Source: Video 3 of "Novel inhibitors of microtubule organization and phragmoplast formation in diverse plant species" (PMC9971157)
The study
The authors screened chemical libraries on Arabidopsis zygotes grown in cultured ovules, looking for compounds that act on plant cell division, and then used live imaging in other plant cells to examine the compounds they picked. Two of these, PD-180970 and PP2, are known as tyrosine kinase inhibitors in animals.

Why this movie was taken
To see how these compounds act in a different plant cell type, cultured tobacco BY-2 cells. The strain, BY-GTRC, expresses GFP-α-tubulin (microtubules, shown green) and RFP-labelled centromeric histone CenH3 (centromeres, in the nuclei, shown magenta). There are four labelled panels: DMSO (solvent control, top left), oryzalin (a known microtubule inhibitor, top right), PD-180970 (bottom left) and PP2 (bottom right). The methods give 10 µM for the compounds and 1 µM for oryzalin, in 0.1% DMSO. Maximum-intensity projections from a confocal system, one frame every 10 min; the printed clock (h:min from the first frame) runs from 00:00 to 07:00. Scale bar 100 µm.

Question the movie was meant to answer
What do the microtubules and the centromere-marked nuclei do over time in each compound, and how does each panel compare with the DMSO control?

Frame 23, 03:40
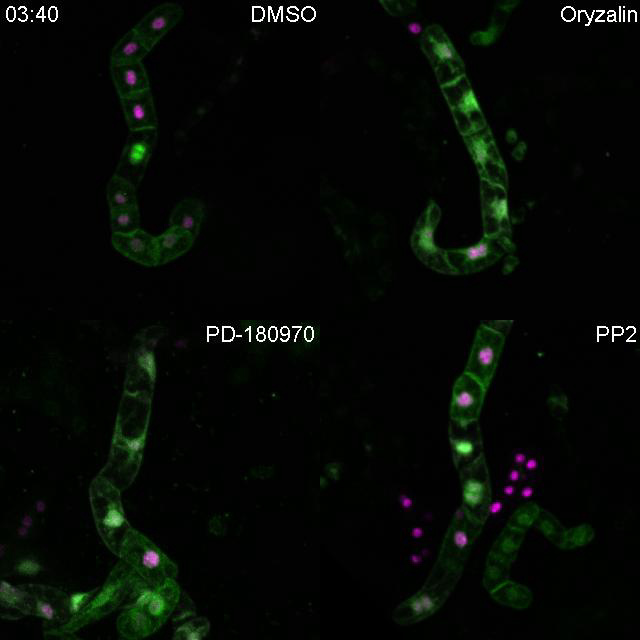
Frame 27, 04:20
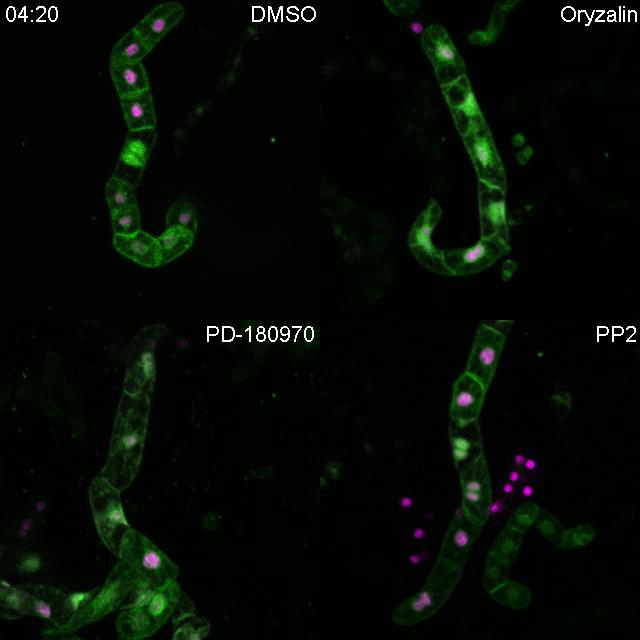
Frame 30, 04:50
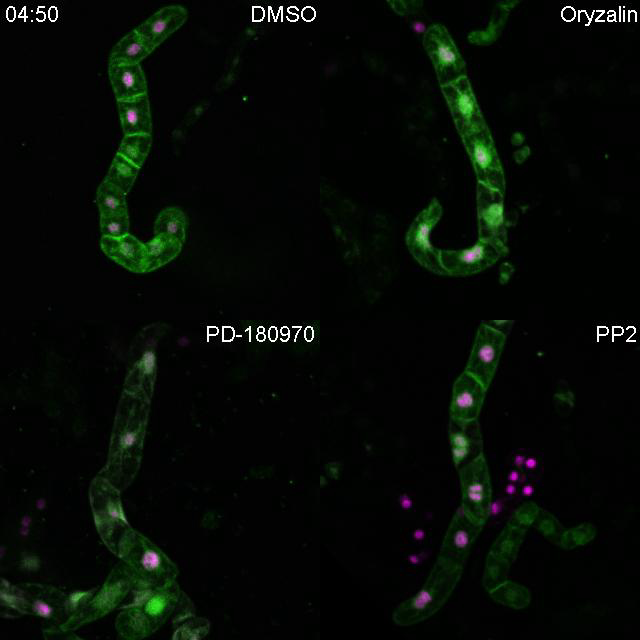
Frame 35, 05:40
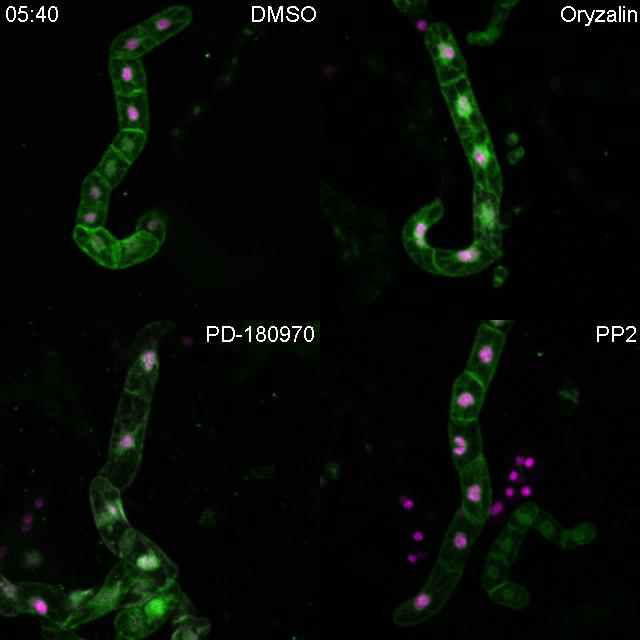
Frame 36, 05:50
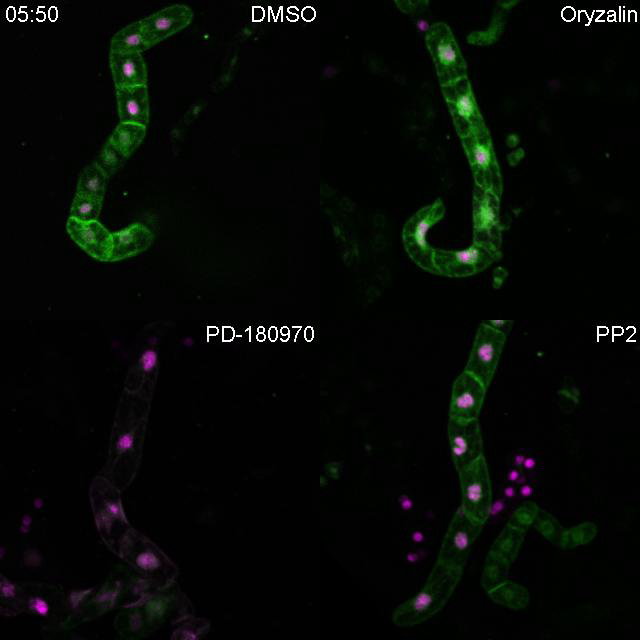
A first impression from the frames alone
Separated centromere sets come back together after failed cytokinesis. Seen: paired CenH3 patches reach up to about 23 µm apart, similar to the control pair when it first becomes distinct. They then close into one lobed or curved patch, whereas control daughters move on to about 40 µm. The time from split to closure differs between cells, roughly an hour in the end cell to about two hours in the lower cell. Inference: without a plate the nuclei may be pulled to the cell centre by residual microtubules or actin, fuse, or be tied by lagging chromosomes. Equally, the control's later spreading may need phragmoplast microtubules that push nuclei apart. One curved patch later becomes rounder, which would suit fusion but also rotation.

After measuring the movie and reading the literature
Sister nuclei rejoin when cell division fails
In four of four PP2-treated tobacco cells in this movie, the two separated chromosome sets drift back into one patch instead of moving apart into two cells; the source paper already shows and states this, and whether the nuclei truly fuse is untested.

What could not be tested comes first: there is no nuclear envelope marker, no raw 3D stack, and no drug added after anaphase, so neither fusion nor the force behind the movement can be decided here.

The observation itself holds. In 4 of 4 PP2-treated BY-2 cells the CenH3 sets separate, then return into one unresolved patch. Peaks are 16-20 µm, slightly less than the reader gave, and closure takes about 90 min to two hours from the peak in three cells, less in the one already split. At 1.67 µm per pixel a single nucleus fits as 9-13 µm, so the last stage is unresolved. Both DMSO pairs instead go from about 18-20 µm to 40-45 µm.

An early approach is not special to PP2. Untreated cells in Videos 6 and 7 come from about 15-17 to 11 µm before settling. What differs in PP2 is that the nuclei end in contact and do not spread. In 2 of 2 control pairs spreading follows the bright phragmoplast stage. I infer that nuclei are repositioned in one shared space when no wall forms; merged patches end near the old nuclear site. Pulling by remnant microtubules remains possible, because in two of the four cells closure overlaps with raised tubulin signal. Hiding of one nucleus in projection is unlikely, since signal did not halve, though rising red signal weakens that test.

Fusion is not shown. In the single PP2 zygote of Video 1 the nuclei look like one round body, tumble, part to 10-12 µm, then appear as one plate. Against extending this, none of the four BY-2 pairs clearly parts again, and the moss pair stays together in the frames viewed. Two BY-2 cells in Videos 6 and 7 show no approach within one hour under PP2; in Video 7 the sets move apart despite a bridge.

The source paper has the finding: Figure S1B shows the lower cell of this movie as separated and then associated nuclei, and the text describes binuclear cells and later nuclear fusion. A single spindle after failed cytokinesis is known in moss. What remains is a time course, a control comparison, and one zygote whose nuclei part again, a step Figure 1G leaves out. I score it low: real, but already in print.

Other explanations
1. True fusion by the end of the movie (about 0.4 in BY-2; compatible with the main account). For: patches round up, and 0 of 4 BY-2 pairs and the moss pair clearly part again. Against: 1 of 1 zygote pair looks like one round body at about frames 20-32, then a dumbbell, then two bodies 10-12 µm apart at frames 54-58, then one plate at frame 59. A round projection is not proof of fusion.
2. Overlap or rotation alone, without approach (about 0.07). Against: 4 of 4 close and stay closed, signal does not halve (weakened by rising red). Rotation of touching nuclei is likely in addition.
3. Chromatin bridges (about 0.15). For: chromatin lies between the sets in 2 of 2 PP2 cells of V6 and V7. Against: the bridged V7 sets move apart. Not resolvable in the main movie.
4. Remnant microtubules pull the sets together (about 0.25). Timing is split: in mid and end cells green is back near the pre-mitotic level before most of the closure (2 of 4), but in upper and lower cells closure overlaps with falling, still raised green (2 of 4). Fig 3C marks remnant bundles. Not excluded.
5. Phragmoplast microtubules push control nuclei apart (about 0.15). Against: 2 of 2 control pairs spread after the bright stage; 10 min sampling and display jumps limit this.

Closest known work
Nearest is the source itself, PMC9971157 (opened): same movie, same statement. What is left as new is small: distances and times, the comparison with the control plateau, and the re-parting of the zygote nuclei.
PMC6433463 (opened; moss kinetochore depletion): cytokinesis failure gives cells with two or more nuclei, and 10% and 25% in two experiments later form a single spindle. Same: nuclei sharing one spindle, as V1 suggests. Differs: cause, and no approach curve in the passages read.
PMC4712874 (abstract only): Arabidopsis embryo mutants with multiple, often polyploid nuclei; end state only.
PMC2490694 (opened): actin in BY-2 cytokinesis; passages read say nothing of nuclei returning.

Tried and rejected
Fitted distances below about 13 µm were not used as real distances. Half-maximum area cannot tell one large nucleus from two overlapping ones. Control green intensity was not used as a clock because brightness jumps, e.g. 181 to 62 between frames 27 and 28. Clustered control distances without a valley were set aside, as were upper-pair values at frames 36-37, where the crop failed. A second moss PP2 event had no readable nuclei. Missing tests could not be added because the 40 calls are used.

